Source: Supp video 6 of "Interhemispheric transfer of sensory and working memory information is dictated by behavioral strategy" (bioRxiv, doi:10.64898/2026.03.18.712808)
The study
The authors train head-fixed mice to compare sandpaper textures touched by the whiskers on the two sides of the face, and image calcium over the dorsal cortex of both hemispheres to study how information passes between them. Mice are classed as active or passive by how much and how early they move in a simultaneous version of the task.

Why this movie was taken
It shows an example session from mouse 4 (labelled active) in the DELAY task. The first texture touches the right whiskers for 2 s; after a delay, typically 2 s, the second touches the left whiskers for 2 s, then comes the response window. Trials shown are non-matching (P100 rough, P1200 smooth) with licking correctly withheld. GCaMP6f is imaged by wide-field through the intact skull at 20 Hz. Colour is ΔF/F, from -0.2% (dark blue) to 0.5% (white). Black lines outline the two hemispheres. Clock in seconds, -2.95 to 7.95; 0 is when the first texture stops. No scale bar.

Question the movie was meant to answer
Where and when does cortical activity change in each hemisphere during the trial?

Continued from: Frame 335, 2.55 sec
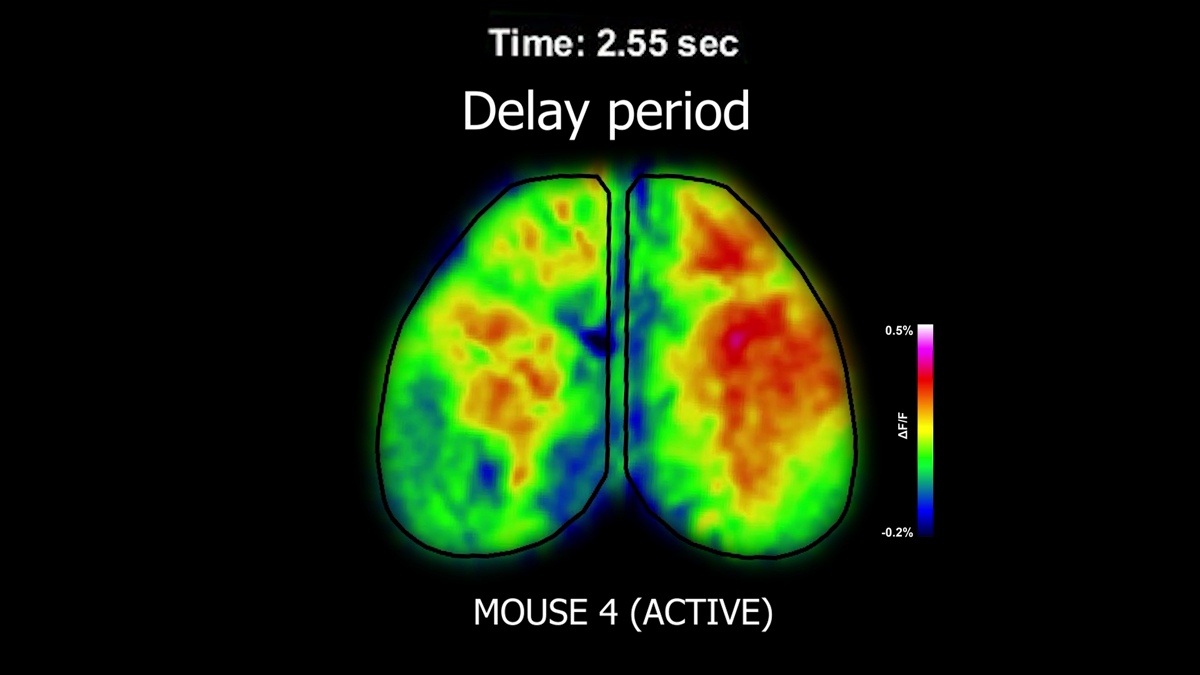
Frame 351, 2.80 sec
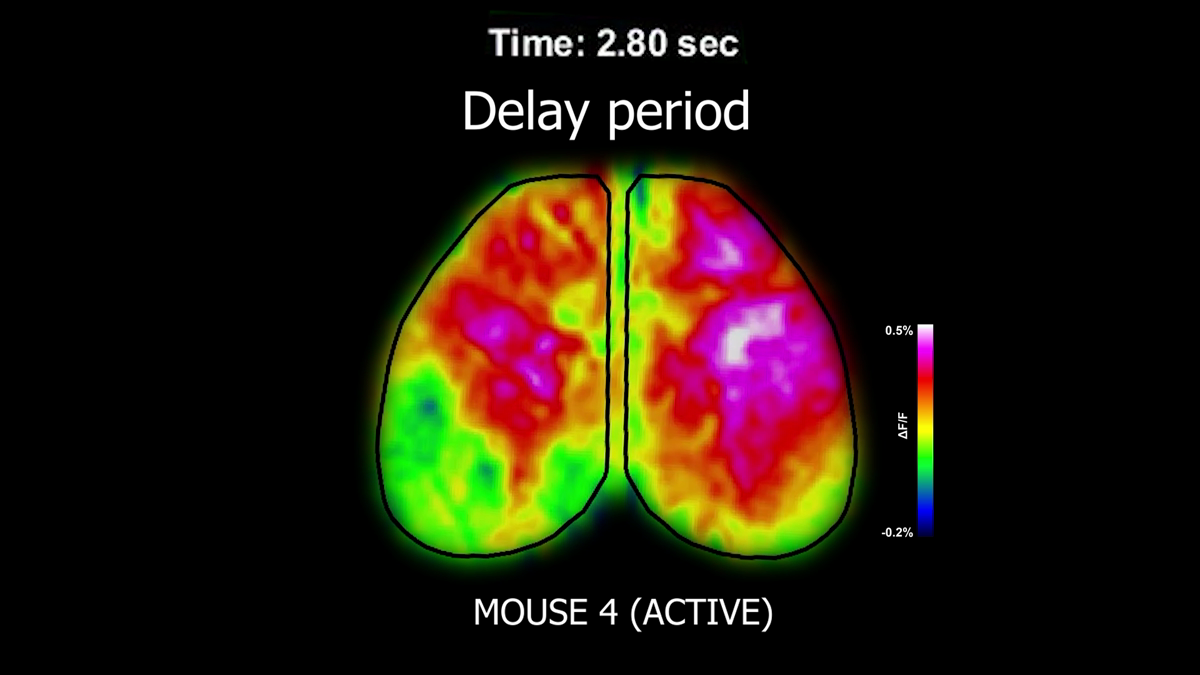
The cortex enters a second delay surge. Calcium rises gently until 2.65 sec, then steeply on both sides through 2.80 sec. Right anterolateral cortex reaches the top of the scale, right frontal cortex nearly so, and the left limb or trunk patch about 0.4% ΔF/F.

Midline cortex joins strongly: the left wedge climbs from near -0.2% to roughly 0.1%, and both retrosplenial strips rise above baseline. Such fast, bilateral recruitment fits whisking, body movement or an arousal burst in this active mouse better than a steady, localized memory of the texture. In the study's separate body-camera movie of an active mouse, the second panel is already moving in at this stage of the delay and the body is moving in all four trials. Touch of the left whiskers is not due until about 4 sec, so approach and anticipation could both contribute.

Left barrel cortex gains only about half as much as the limb or trunk patch, reaching roughly 0.2%, and the posterior lateral cortex behind it stays close to baseline. A fixed optical offset would not limit a shared rise there, so these neurons are probably recruited less, perhaps through lingering inhibition or adaptation, unless local blood volume is increasing simultaneously.

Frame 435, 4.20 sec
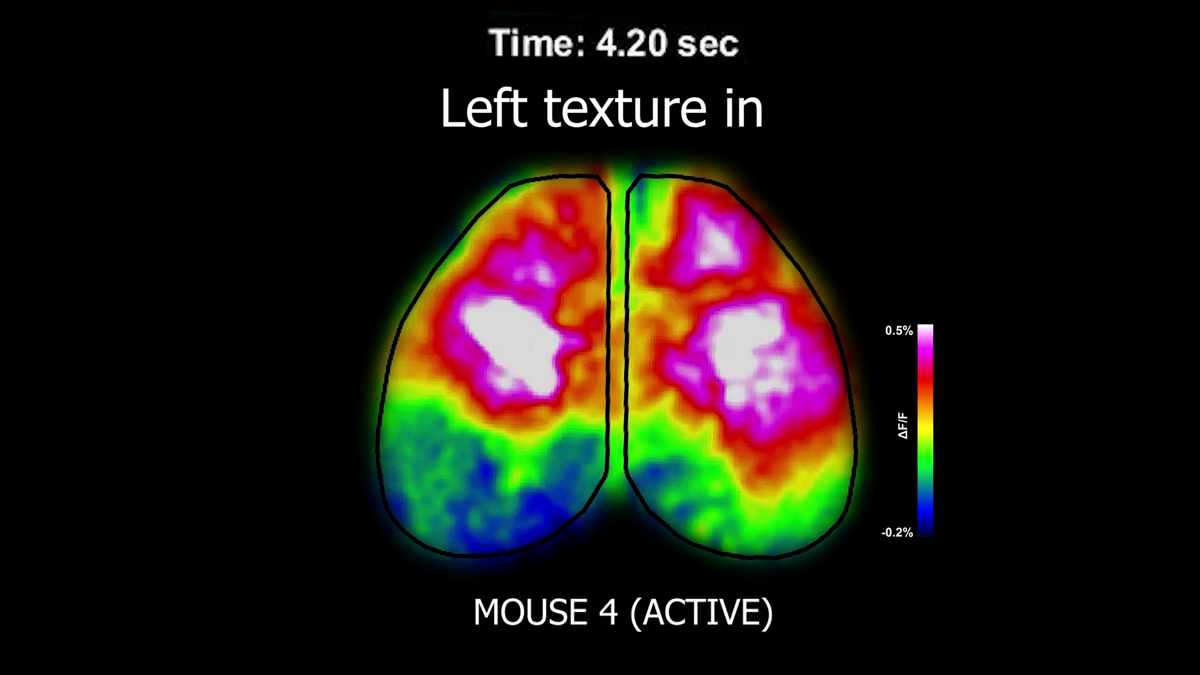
The delay surge grows into the strongest activation so far, then collapses around arrival of the left texture. After slow growth to 3.05 sec, limb and anterolateral cortex top the scale first and frontal and midline cortex follow by about 3.30 sec. At the peak, 3.50–3.85 sec, about half of the left map and two thirds of the right exceed the scale, hiding true peaks. As before the first touch, the rise precedes the texture's stop, which fits anticipation, approach cues or preparatory whisking and posture; shared drive this broad cannot be read as texture memory.

Decline starts by 3.95 sec and is sharpest by 4.20 sec, suggesting that drive ends. The left limb or trunk patch and right lateral cortex remain at or above 0.5% ΔF/F. Right barrel cortex stays above the scale until about 4.15 sec, longer than its surroundings behind, which could include left-whisker touch, but no touch rise separates from the clipped, falling background.

Left barrel cortex also joins, reaching about 0.4% at 3.75 sec and keeping about 0.25%. Only the posterior lateral cortex behind it stays near 0.1–0.15% and drops back below baseline; posterior cortex sinks on both sides, lower on the left. Reduced activity and delayed blood absorption could both contribute.

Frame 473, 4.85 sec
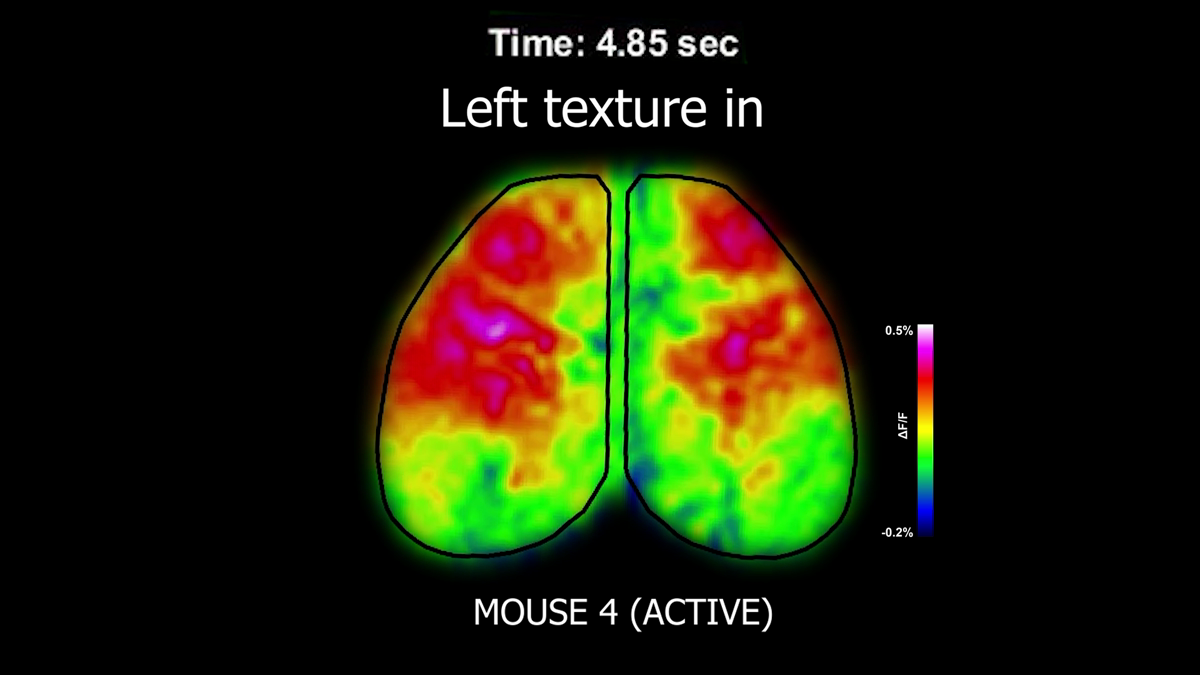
Cortex finishes dropping from its saturated peak by about 4.45–4.50 sec, then partly reactivates while the left texture stays in. Right lateral cortex, which should receive the left whiskers' input, falls from about 0.5% ΔF/F to 0.2–0.3% and regains nothing apart from a small anterolateral focus that holds. Any right barrel touch response was therefore brief or buried in the earlier surge; adaptation, inhibition or waning movement could explain the loss.

Left lateral cortex, including barrel cortex, instead climbs from roughly 0.2% to 0.3% after 4.50 sec, while the left limb or trunk patch eases, tipping the balance toward the side ipsilateral to touch. This mirrors the first touch, when the right barrel territory outlasted the left. Callosal input could contribute, but both frontal areas also rise, so whisking, posture or arousal remains plausible.

Posterior cortex sinks until about 4.45 sec, then recovers on both sides, with left posterior lateral cortex reaching 0.1–0.15%. The medial strips near the midline, which had reached the scale's bottom on the right, gain about 0.2% and return to around baseline, so this rebound is broad and stronger on the left laterally. Clearing blood volume could add to renewed activity there.

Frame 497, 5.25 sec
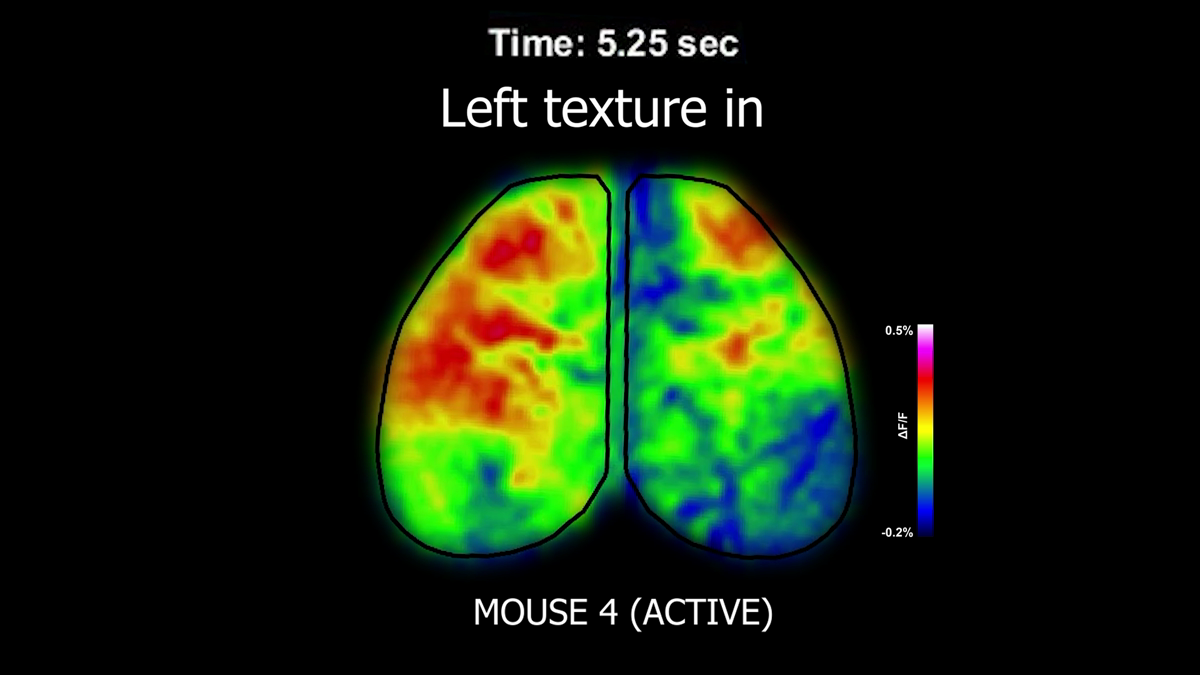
Cortex loses activation on both sides while the left texture stays in, and the right hemisphere, which receives the left whiskers' input, loses more. Both sides hold until about 4.95 sec, then fade, fastest after 5.15 sec. Left lateral cortex drops from roughly 0.3–0.4% to 0.2–0.3% ΔF/F, with barrel cortex among the best preserved, while most of right lateral cortex falls to about 0–0.15%, leaving a small sensorimotor focus near 0.2%. The shared part fits waning whisking, movement or arousal.

Right posterior lateral cortex sinks to about -0.1% along a branching, vessel-like trough, and right medial frontal cortex also falls below baseline. Left posterior cortex dipped similarly about a second after the first texture stopped, so the deeper trough has switched sides with the touched whiskers. That is compatible with hyperaemia and absorbing blood after contralateral touch, perhaps with neural suppression, but posterior cortex also dipped on both sides just after the delay surge, so touch need not be its only cause. Whether right barrel cortex responded beneath that surge therefore stays open. The left's advantage may be partly optical, and is not evidence of callosal transfer by itself.

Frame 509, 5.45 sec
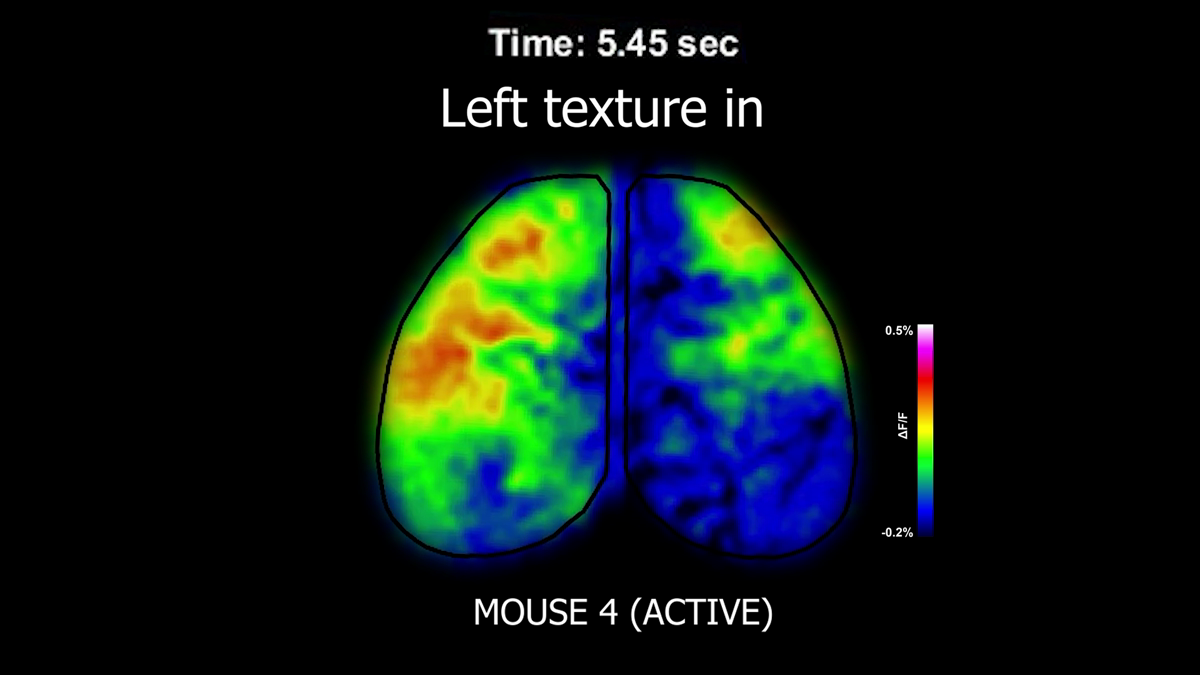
Both hemispheres keep losing activation together while the left texture stays in, so the current fall looks mostly shared rather than specific to the touched whiskers. Within 0.2 s, left lateral cortex drops from about 0.25–0.3% to 0.2% ΔF/F, the right anterolateral focus falls to just under 0.2%, and much of right posterior cortex reaches -0.1% or lower. The map keeps its pattern as it sinks, with no new focus, as expected if whisking, movement or arousal is waning over pre-existing regional differences.

Medial cortex falls hardest. The left strip, probably retrosplenial, goes from slightly above baseline to below it, and right midline patches reach the scale's bottom. Absorbing blood probably contributes, since the huge bilateral surge peaked almost 2 s earlier, when functional hyperaemia would typically be developing. On the right, tissue between the vessel-like branches also sinks, which could reflect capillary blood volume or reduced neural activity, so touch-related hyperaemia alone does not account for the decline.

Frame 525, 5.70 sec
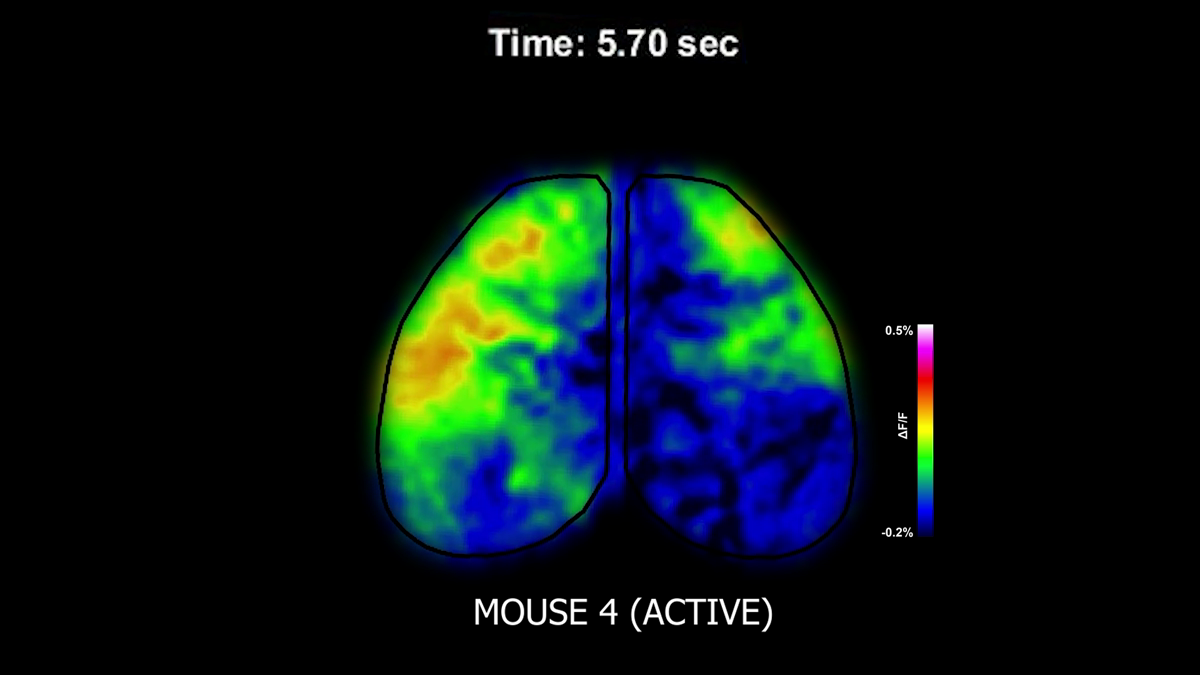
Cortex keeps losing activation on both sides, but more slowly, as the shared drive runs down late in the second touch. Over 0.25 s, the left frontal and lateral patches slip only from just above 0.2% ΔF/F to about 0.2%, and right anterolateral cortex eases to about 0.15%. A slowing fall is expected as residual calcium clears and activity approaches a lower level; the first touch period ended in a similar way.

Left posterior lateral cortex slides from about 0.05% toward baseline, and the midline patches on both sides deepen. Right posterior cortex sinks further, its branching trough nearing the scale's bottom. Because this region is still darkening as the lateral areas slow, lingering blood absorption probably contributes, though reduced activity could too.

The texture label disappears between 5.55 and 5.65 sec, without any new focus or rebound. As after the first touch, its disappearance need not mark withdrawal. No separate frontal activation accompanies the withheld lick so far.

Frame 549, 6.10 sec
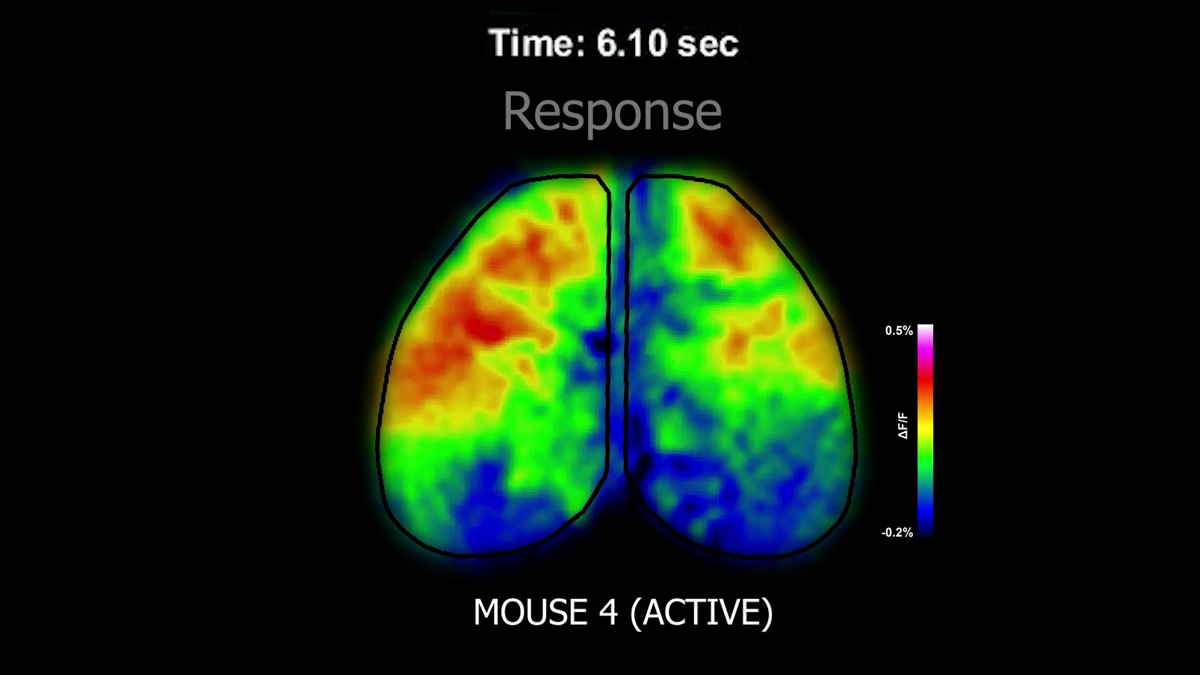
Cortex on both sides reactivates as the second touch period gives way to the response window. Activity holds almost level until about 5.95 sec, then jumps by 6.05 sec and is still climbing at 6.10 sec. The left limb or trunk patch reaches about 0.3% ΔF/F, left frontal cortex and its right counterpart about 0.25–0.3%, and right sensorimotor cortex 0.2–0.25%. A similar burst followed the first touch by about 2 s, which suggests a shared trigger such as texture withdrawal, its sound, or the whisking and postural adjustment around it. In a related task a response tone also sounds around withdrawal (PMC7142160), and a cue or decision could add to this burst, but licking is withheld, so licking itself is an unlikely source.

Right posterior cortex gains roughly 0.1–0.15% within 0.15 s, faster than blood volume typically clears, so neurons there are probably joining in. The tissue between the vessel-like branches brightens most, supporting a lingering blood offset beneath. The left posterior trough gains about half as much, so recruitment remains uneven.

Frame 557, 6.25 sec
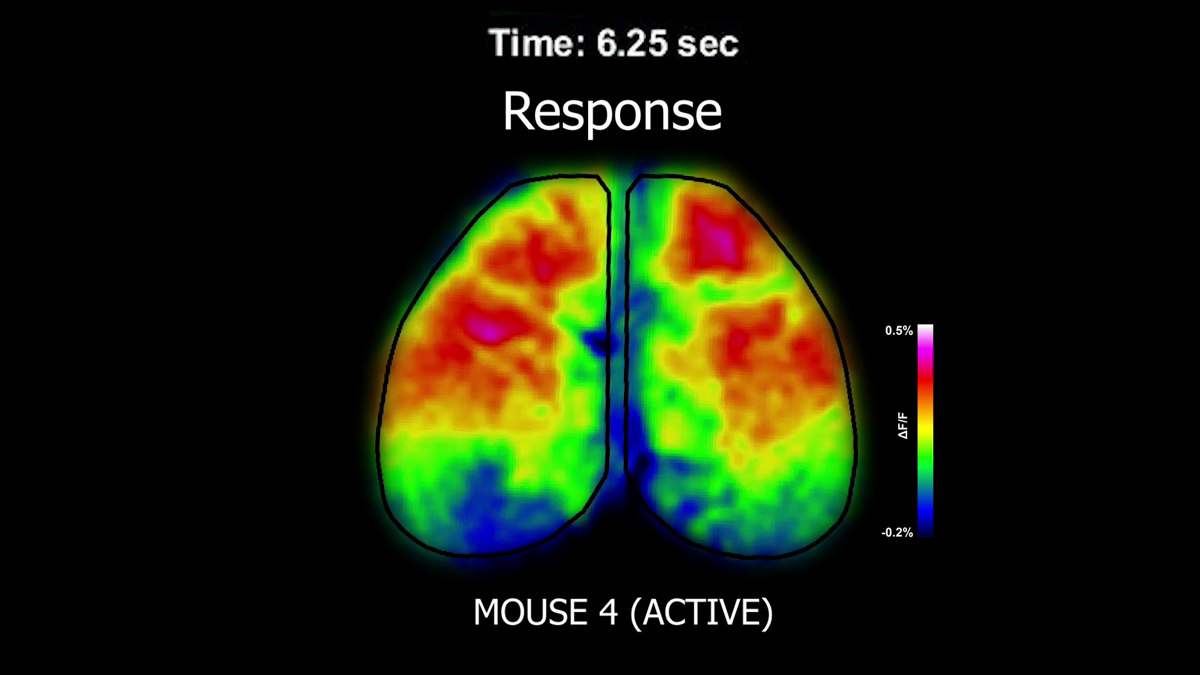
Activation now spreads backward through right lateral cortex, into the territory that probably includes barrel cortex for the left whiskers. There calcium climbs from near baseline to about 0.2–0.25% ΔF/F in 0.15 s, mostly after 6.15 sec, while the already raised left limb or trunk patch gains less, reaching about 0.35%. That right-weighted gain fits left whiskers slipping off or moving against the withdrawing texture, on top of a shared drive from whisking, posture or arousal. After the first texture the left hemisphere, barrel cortex included, likewise regained more than the right, so the larger rebound changes sides with the released whiskers. In both cases, however, that hemisphere started from a deeper trough and its limb cortex rose too, so recovery from suppression or renewed whisking could also explain the rise. Its speed makes blood clearance alone unlikely.

Frontal areas, probably motor, strengthen on both sides, with the right reaching about 0.35–0.4%. They may reflect a cue, movement or the decision to withhold licking, which this map cannot separate. The left posterior trough rises less and the midline wedge barely changes, so recruitment remains regional.

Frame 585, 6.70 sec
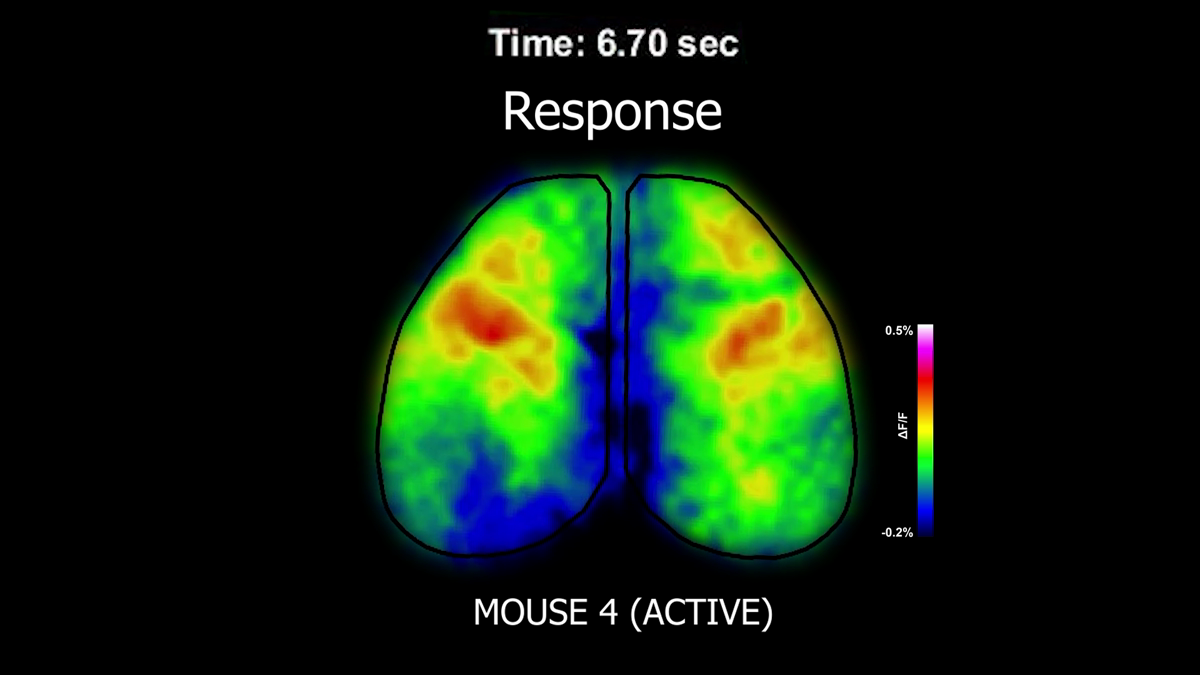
The response-window burst ends within about half a second in frontal and posterior cortex, while limb and trunk cortex outlasts it. Both hemispheres peak around 6.30–6.35 sec, when right frontal cortex reaches about 0.4% ΔF/F, then fall most steeply after 6.45 sec. Frontal areas drop to 0.15–0.2%, leaving the left limb or trunk patch near 0.3% and a right sensorimotor focus near 0.25%. Frontal decline fits GCaMP6f calcium clearing as a brief movement, cue or arousal drive ends.

Right posterior lateral cortex lags: its activation still extends backward at 6.45 sec, when left lateral cortex is already fading, and a small focus persists. Left-whisker release could contribute, as could visual or parietal input from the moving texture.

Midline strips sink toward the scale's bottom, through reduced activity, blood absorption or both. Left posterior cortex is again lower than right although the right whiskers have not been touched again, so a deep posterior trough does not by itself mark recent contralateral touch.

